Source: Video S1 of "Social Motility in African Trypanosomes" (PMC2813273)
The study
The authors grow procyclic-form (tsetse fly midgut stage) Trypanosoma brucei, a flagellated single-celled parasite usually studied in suspension culture, on semisolid agarose plates, and film how the parasites behave in contact with a surface.

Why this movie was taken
It is part of the basic description of parasites on plates, at low magnification and over many hours. Cells from suspension culture were put on 0.4% agarose in culture medium. No knockdown or other treatment is mentioned for this movie; the exact cell line (Antar 1 or 29-13) is not stated. Single panel, greyscale transmitted light, no fluorescent marker; parasites appear darker or textured against the agarose. Zeiss Axiovert 200M, 2.5x objective, room temperature. One frame every 10 min, 145 frames, 24 h elapsed; played at 5 frames per second (3000x). The time after plating at the first frame is not stated. No clock or scale bar is visible in the first and last frames; the matching figure has a 100 µm bar.

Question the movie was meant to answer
How does the arrangement of parasites on the agarose surface change over a day, and how does it arise?

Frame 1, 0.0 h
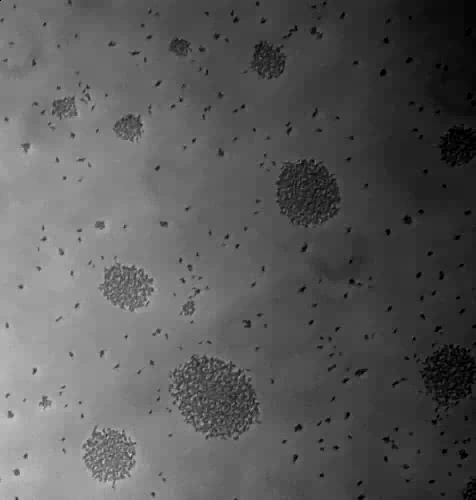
Procyclic *Trypanosoma brucei* is the form that lives in the tsetse midgut: an elongated cell about 20 µm long, with one flagellum attached along its side whose beat, usually starting at the tip, pulls the cell along flagellum-first. A GPI-anchored procyclin coat covers its surface. In suspension culture these parasites mostly swim as individuals, but in the fly they live against tissue surfaces, and the agarose tests what they do when held on a moist surface. Groups could arise in two ways: cells could move together and stay, or a founder could divide and its daughters remain in place. Procyclic cells typically double in roughly half a day at their optimal 27 °C, probably more slowly at room temperature, so a day of filming allows both to contribute.

The population is already unevenly distributed. Rounded communities, the larger ones probably holding hundreds of cells, sit among scattered single parasites and clumps of a few. Cells inside a community are packed in a granular, apparently shallow layer with ragged edges, where individual parasites protrude. The range from tiny clumps to large discs suggests groups at different stages of growth, but one frame cannot separate recruitment from division, or show whether any cell is moving.

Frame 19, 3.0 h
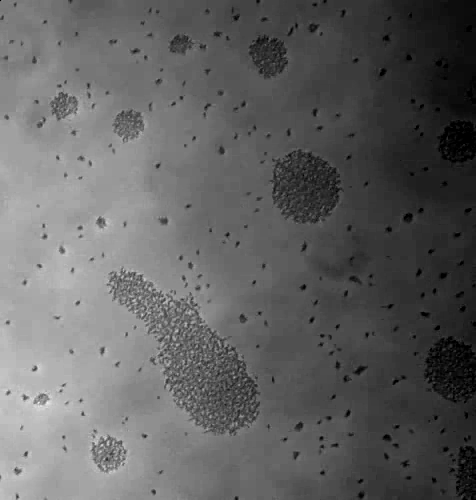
Whole communities are now merging, so recruitment, not only division, builds the large groups. The lower-left community first crept toward the biggest one and lengthened in its direction, so that the gap between them roughly halved over two hours. Between 2.2 and 2.3 h the two joined through a dense bridge of parasites. By 2.8 h that bridge had drained into the larger group and broken, leaving a much smaller rounded remnant, and by 3.0 h the big community had fused with the one to its upper left, taking in a small clump between them. More than half of the lower-left community's area was lost, probably because its cells moved into the larger group.

Each joining took under about ten minutes, far too fast for division. Meanwhile most scattered parasites barely shifted, so cells in groups travel more readily than isolated ones. Flagellar motility within the crowd probably contributes. Shared surface fluid may also coalesce and carry cells, and these frames cannot separate the two. The large central community, which did not merge with another, still gained about 17% in footprint over the three hours; division, spreading or local recruitment could explain that.

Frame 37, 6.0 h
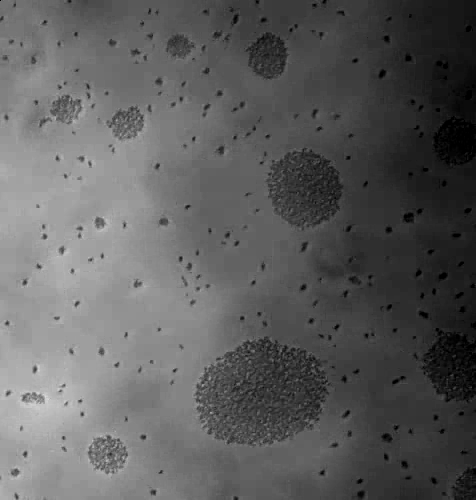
The merged community now behaves as a cohesive, travelling collective that first contracts and then spreads again. Its upper-left arm withdrew by 3.5 h and the group rounded up by 4.0 h, leaving only a few stragglers and covering about a fifth less area than at 3.0 h. It then bulged toward clumps on its lower right and, around 5.5 h, toward another farther up, regaining about a quarter in area; those clumps disappeared or shrank as its front arrived, then the front drew back slightly. Most were probably absorbed.

The few captured clumps look too small to account for the regained area, and the swing in both directions took little more than an hour each way, so the parasites mostly repacked, crowding or piling up and then spreading. Fluid coalescence could explain the rounding, but simple drift fits the continued advance less well, because neighbouring communities stayed put. Flagellar motility inside a shared fluid layer is the likelier drive. Whether the bulges are attraction to other parasites or chance contacts remains unresolved.

The central community's footprint grew by perhaps 12–15% without a visible merger, about the same pace as before and compatible with division, though flattening or local recruitment could contribute.

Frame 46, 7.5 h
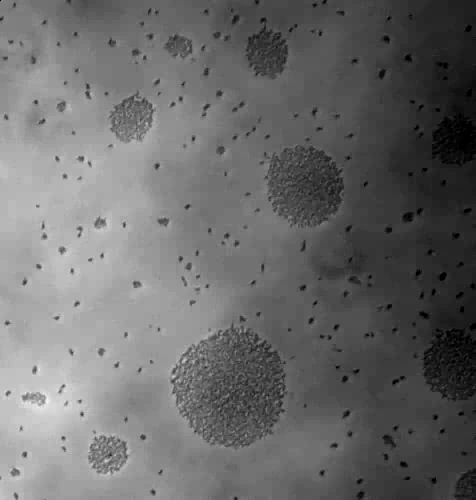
Two neighbouring small communities in the upper left have merged. They reached toward each other before contact, with the left one stretching and shifting rightward from about 6.3 to 6.7 h and the right one elongating toward it. By 7.0 h they were one rounded group, close to the right partner's original site, and only a small remnant stayed where the left one had been. The merged area roughly equals the sum of both, so rearrangement explains it without division. Approach across a gap favours active flagellar movement over coalescence after contact, perhaps guided by a signal, although an unseen fluid film could link them.

The largest community reversed, shifting leftward by about a quarter of its width and rounding up. Its right edge withdrew, leaving few stragglers, while its left front took in small clumps. The earlier advance was therefore not a persistent direction. The parasites reposition as a crowd while most isolated cells stay put. The central community stays in place and keeps widening without a merger, by another 7–10% in footprint over this hour and a half. A rate near 5% per hour, held since the start, fits steady division better than a passing spread.

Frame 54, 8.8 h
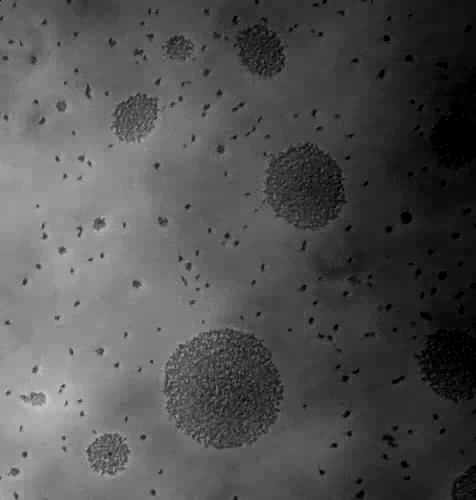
Communities are now mostly holding position and changing shape at their margins, with no large merger. The two mid-sized groups near the top are polarising: the topmost stretches toward its upper left, and the one formed by the earlier merger lengthens toward its upper right. At 8.7 h the latter pushed out a point toward a nearby clump, then had largely pulled back by 8.8 h, leaving the clump in place. Such a brief, reversible extension suggests parasites pushing together at a flexible edge, probably by flagellar beating. It also shows that reaching toward other cells need not end in capture.

Pairs of neighbouring clumps have coalesced, including one to the right of the central community, so small groups also build by joining.

The largest community's leftward shift has slowed to a few percent of its width. It, the central group and the lower-left group are slightly broader without visible mergers; division could contribute, but so could flattening or edge fluctuation.

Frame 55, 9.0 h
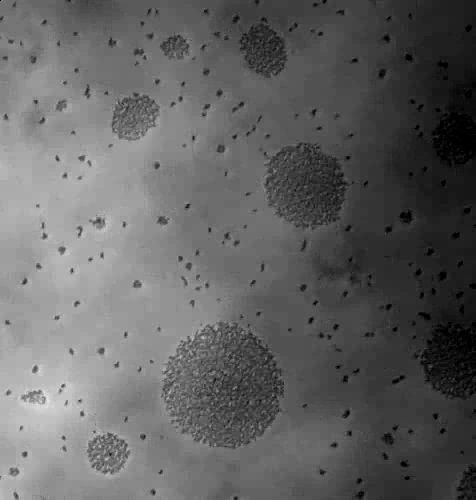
The large communities reshape their margins within minutes, on top of any slower growth. The largest pushed its upper front outward by roughly 4% of its diameter in ten minutes while its lower edge stayed put, so its footprint grew by about 3% without a visible merger. That is faster than division could explain. Its parasites probably spread into a looser or thinner layer, driven by flagellar beating or by spreading of their shared fluid. A gain between two frames therefore cannot be read as division. The central community's footprint changed by less than 2% here and remains close to its slow, steady trend, which division could still explain.

The two polarised groups near the top did not follow through: the topmost drew back its upper-left side and shifted slightly right, while the earlier merger product became rounder. Their stretching was therefore reversible.

The central community now has a fine point on its right margin, with a tiny speck, possibly one or a few cells, between it and a nearby clump. This could be the start of contact or another brief probe. Most scattered parasites remain in place.

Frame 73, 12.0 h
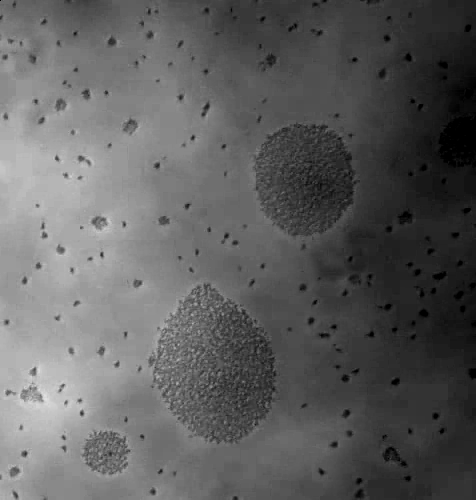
Fusion has cascaded: four communities became one within about two hours. By 9.5 h the upper-left group had stretched a pointed front toward its small neighbour; they were one body by 9.7 h, trailing a thin tail, and by 10.0 h they and the topmost group formed one band. This had compacted by 10.3 h, pointed a tip toward the central community at 10.5–10.7 h, and drew it back to a blunt front at 10.8 h. At 11.0 h the two formed a rod, and by 11.5 h the parasites had gathered into a disc around the central group's site, leaving two small clumps behind. The final area is slightly below the summed starting areas, so recruitment and repacking explain it without division.

Repeated pointing before contact supports motile cells probing, perhaps guided by a signal, while rapid rounding suggests cohesion or surface tension of shared fluid. Clumps along the route mostly vanished, probably absorbed.

The largest community has kept a blunt tip since about 10.0 h and reached the small clumps above it, several of which are gone, so this protrusion is more lasting than earlier probes. Two right-edge communities left view by 11.0 h, while a third is still partly visible; the fate of the lost two is unknown.

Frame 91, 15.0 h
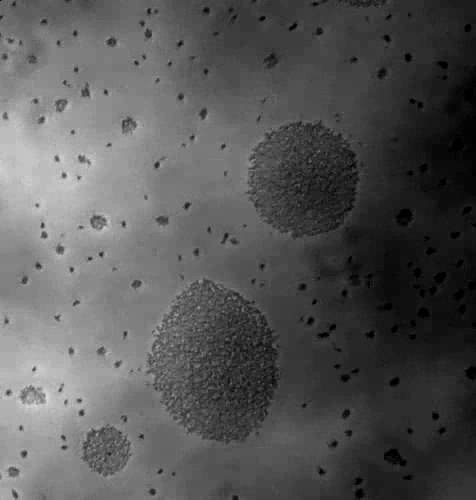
The system has entered a quiet phase in fusion, but not in growth: no large communities merged in three hours, while the parasites in all three large groups slowly covered more ground. The central community, newly formed by fusion, became rounder and gained roughly 13–14% in area at a nearly even pace. The largest and lower-left communities gained about as much in proportion, 11–15%. Growth of 4–5% per hour, shared by groups of very different size and history, points to division as the main cause rather than relaxation after a particular fusion; spreading and small captures may add to it. In other work, procyclic colonies on agarose also expanded exponentially, if more slowly, and this was attributed mainly to cell growth (PMC11653114).

The largest community's tip lasted but became blunter. Around 13.5 h a few cells or tiny clumps lay just ahead of it, and by 14.0 h the edge was compact again, so cohesion seems to hold the front together. It has not contacted the central group, so a nearby neighbour is not sufficient to trigger fusion.

An elongated pair of clumps between the upper-left clumps and the central group compacted by 13.0 h, while most isolated clumps stayed put. Another community's edge is entering at the top, and the last right-edge community left view by 12.5 h.

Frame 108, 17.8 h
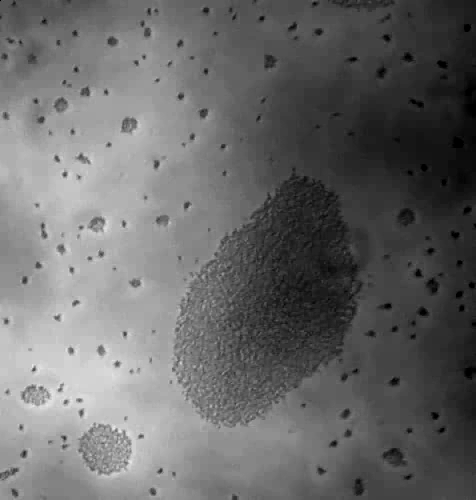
The two largest communities have fused, ending the quiet phase abruptly. Until about 16.3 h both only broadened, and the largest community's blunt tip flattened and drew back, so that protrusion was less lasting than I suggested at 12.0 h. Its parasites then pushed out a new, broad front on the side facing the central group: between 16.3 and 16.7 h the gap shrank from about half to about a third of the central group's diameter, while the central group barely moved. Within the next ten minutes they crossed the rest and formed one continuous rod. The approach was thus a broad advance by one partner, not a fine point, though a brief point could have been missed.

The rod then shortened by about a quarter and widened by a similar fraction over an hour, vacating much of the central group's former site with few stragglers. Most clumps in its path vanished, probably absorbed. Its footprint is only about 4–8% above the combined area just beforehand, so fusion explains nearly all of its size; recruitment, spreading or some division could supply the rest. Flagellar motility probably closed the gap, while cohesion or fluid surface tension probably drives the rounding, slower here than in the smaller fusions. The lower-left community broadened without a visible merger, so division may contribute there.

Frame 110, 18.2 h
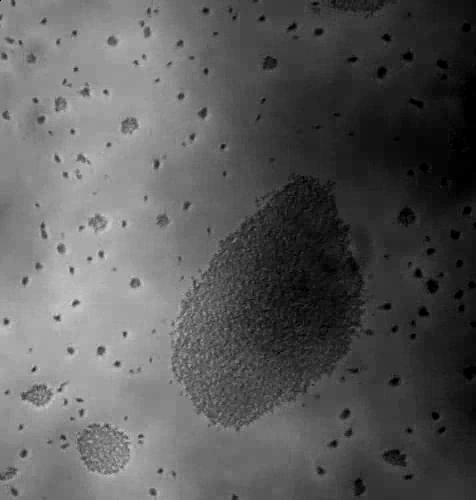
The newly fused community is relaxing only slowly. Its length has hardly changed over these twenty minutes, while its flanks have crept outward by a few percent of its width and its upper-left shoulder has filled in. The earlier shortening has therefore nearly stalled, perhaps because parasites spread sideways as fast as cohesion gathers them. Some clumps beside its lower-right flank shrank or met the edge and were probably taken up. This is too fast to credit to division.

The smaller of the two lower-left groups rounded by 18.0 h, then shifted slightly right and left a short tapered tail on the opposite side, so small groups also reshape as a crowd. Its larger neighbour kept its size and place. At 18.0 h it briefly showed a faint fringe, and afterward a couple of new specks lay outside it. These may be cells carried out by a thin film of fluid or by swimming, but one frame cannot decide. Most isolated clumps stayed still.

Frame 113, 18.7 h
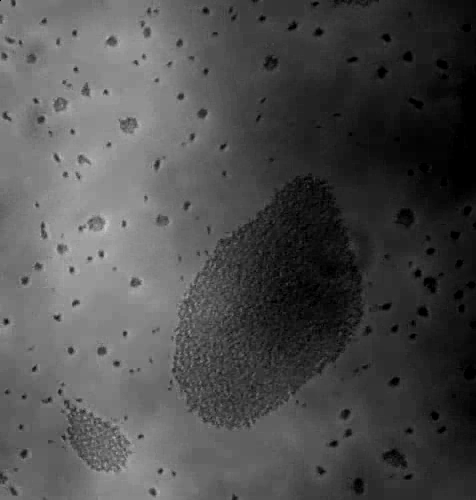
The two lower-left communities have fused, and the smaller one did most of the travelling. Its earlier rightward shift, with the tapered tail, now looks like the start of this approach. By 18.3 h it had stretched toward a clump on its right and reached it. By 18.5 h it had moved about half its length toward its neighbour, leaving a tiny clump where the tail had been. The larger group stayed round and in place until then. Within the next ten minutes the parasites closed the gap and formed one oval over the larger partner's site, tapering back toward the smaller one's, with a few stragglers behind. Several intervening clumps vanished, probably absorbed.

The merged area roughly matches the sum of the two groups, so division need not contribute. Movement before visible contact favours flagellar motility, perhaps guided by a signal, although an unseen fluid film could have drawn the groups together at the end.

The giant community kept its size, but its upper-left shoulder drew in slightly, so that filling-in was not lasting. The community at the top edge is withdrawing from view.

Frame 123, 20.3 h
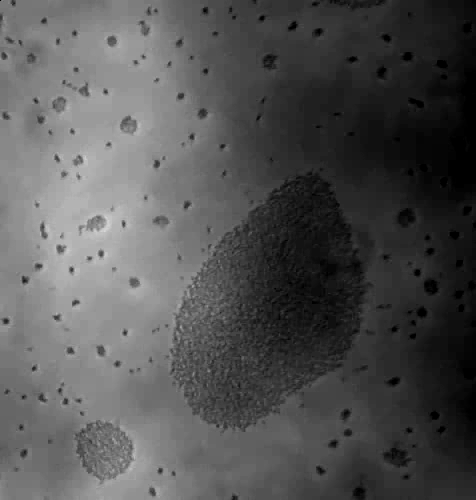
The newly fused lower-left community finished rounding quickly. By 19.0 h its parasites had drawn in the tapered tail and formed a compact disc, leaving a few small clumps along the vacated path. It has since held its place and roughly its size, so this was rearrangement, not growth.

The giant community remains egg-shaped more than three hours after fusing, and no rounder than at 18.7 h. Its lower-right flank bulged until about 19.8 h, then retreated by several percent of the group's width, most of it within ten minutes, while its lower-left flank crept outward. Clumps beside the bulge vanished or shrank, probably taken up, and the overall footprint grew only a few percent. Slower rounding in the larger crowd fits cohesion or surface tension working against drag, since parasites must rearrange over longer distances, with flagellar beating probably keeping the edge restless.

To its left, a small group repeatedly joined a tiny neighbour and separated again, now extending a thin arm there. Contact alone therefore does not guarantee lasting fusion. Most isolated clumps stayed put. The top-edge community has partly returned, so its withdrawal was not lasting.

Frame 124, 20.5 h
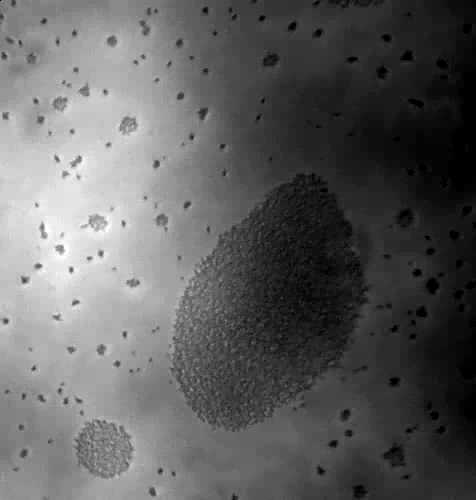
The large communities are holding steady while the small groups keep rearranging in place. Over these ten minutes, the small group left of the giant community became rounder and pulled in most of its arm, leaving a short, thin strand with at most a faint connection. Its neighbour nearer the giant changed from a flat oval to a more upright shape with a tiny tail, a round clump below it stretched sideways, and a compact clump farther up became an elongated pair.

These groups barely shifted their centres, and the changes are too fast for division. Parasites in them are therefore probably still beating and jostling, so lack of motility need not explain why isolated clumps stay put; too few cells pushing in different directions, or a confining fluid film, might hold them there. In the giant community such local pushes probably average out: its egg shape is nearly unchanged, apart from a slightly blunter, lower upper end.

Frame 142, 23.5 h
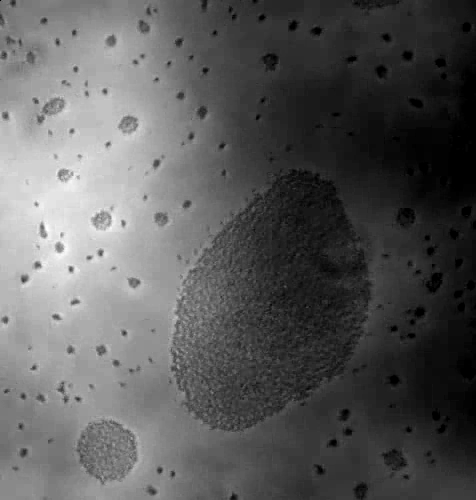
Small groups are still coalescing while the giant community slowly relaxes and spreads, so the collective behaviour persists to near the end of the day. In the upper left, three neighbouring clumps gathered into one rounded group by about 22.0 h, and a touching pair near the top also became one. The small group with the arm took in its tiny neighbour, rounded up and shifted slightly toward the giant, so its earlier separations delayed fusion rather than preventing it. Another group reached a clump on its upper right around 22.8 h, drew in most of it by 23.2 h, then turned and has stretched almost to a clump on its lower left, perhaps probing before contact.

The giant's narrow upper end broadened and its lower-right edge smoothed, taking in the last specks there, while its footprint grew by about 10%, mostly in width. Cohesion or surface tension is probably still rounding it slowly, and the added area is compatible with division as well as with spreading. The lower-left disc gained roughly 4–11% in area without a visible merger, also a pace compatible with slow division. Most isolated clumps neither moved nor clearly grew.

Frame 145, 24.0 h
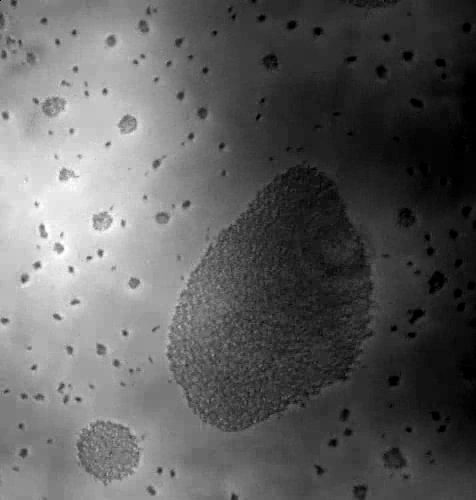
Contact between small groups is still turning into fusion as the day ends. The stretched upper-left group joined the clump on its lower left by about 23.7 h, remained one elongated body at 23.8 h, then rounded up over the larger partner's site by 24.0 h. This supports the earlier reading of its stretching as an approach before contact, probably by flagellar motility, followed by cohesion or fluid surface tension. A small group below it now points an arm at a speck, and two clumps right of the giant have joined.

The giant is still broadening slowly, though not evenly: its upper end edged outward and its upper-left flank drew in a little, while its lower flanks crept outward. Its footprint gained only 2–3%, so its parasites were mainly redistributed.

Over the day, repeated fusion and capture concentrated scattered communities into one giant. Division probably enlarged the groups between fusions, but cannot explain the abrupt changes.

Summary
Procyclic *T. brucei* on agarose lived as cohesive crowds that shifted, reshaped and fused, while most scattered cells and clumps stayed put. Communities were already present at 0 h. By 3.0 h the largest had fused with one neighbour and drawn in most of another. Two upper-left groups stretched toward each other and merged by 7.0 h. Between 9.5 and 11.5 h, four communities became one disc around the central group's site. After a quiet phase, the largest pushed a broad front toward the central group from 16.3 h and the two were one by 16.8 h; two lower-left groups followed by 18.7 h. Small clumps were still joining at 24.0 h.

Between fusions the groups also grew in place. Two communities that met no large neighbour for 10–14 hours enlarged steadily by about 5% per hour, doubling their footprint in about 14 h, a plausible pace for division.

Flagellar beating probably drives the protrusions, while cell cohesion or surface tension of shared fluid rounds the product. Small fusions rounded within about an hour, but the giant was still egg-shaped seven hours later. It ends covering roughly twice the founders' summed initial area, or slightly more.

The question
Partly answered. The change in arrangement is clear: many separate communities became one giant, one smaller disc and scattered clumps (0.0, 8.8, 15.0 and 24.0 h). The route is also clear: whole groups relocated and fused, capturing small clumps (2.2–3.0, 6.3–7.0, 9.5–11.5, 16.3–16.8 and 18.0–18.7 h), in steps too fast for division, on top of slow growth.

The cause is less clear. Individual cells cannot be tracked, so this movie does not separate flagellar motility from fluid coalescence, or attraction from chance. Cell number was not measured, the first communities formed before filming, and groups leaving at the right edge were lost.

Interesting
1. Groups often advanced or stretched toward neighbours before visible contact (0–2.2, 6.3–6.7, 10.5–10.7, 16.3–16.7, 18.3–18.5 h), although some probes retracted. Parasites may sense one another, as a review of trypanosome social motility proposes (PMC4683075). Moderately sure of the pattern, unsure of the cause. Test with faster, higher-magnification imaging, beads to reveal fluid flow, paralysed-flagellum mutants, and conditioned medium as a directional source.

2. Crowds travelled, yet small clumps changed shape without relocating for hours. Collective movement may need a minimum cell number or fluid pool. Fairly sure of the contrast. Test by seeding known cell numbers at varied agarose concentration and humidity.

3. Footprint grew without fusion, in large communities and in stationary clumps, which typically about doubled in area over the day. Division is the likeliest main cause; in other work, procyclic colonies on agarose doubled their area in about a day, attributed mainly to cell growth, with thinning adding to it in dense colonies (PMC11653114). Sure of the area gain, not of a gain in cell number. Test by counting labelled nuclei, measuring layer thickness, and blocking division.

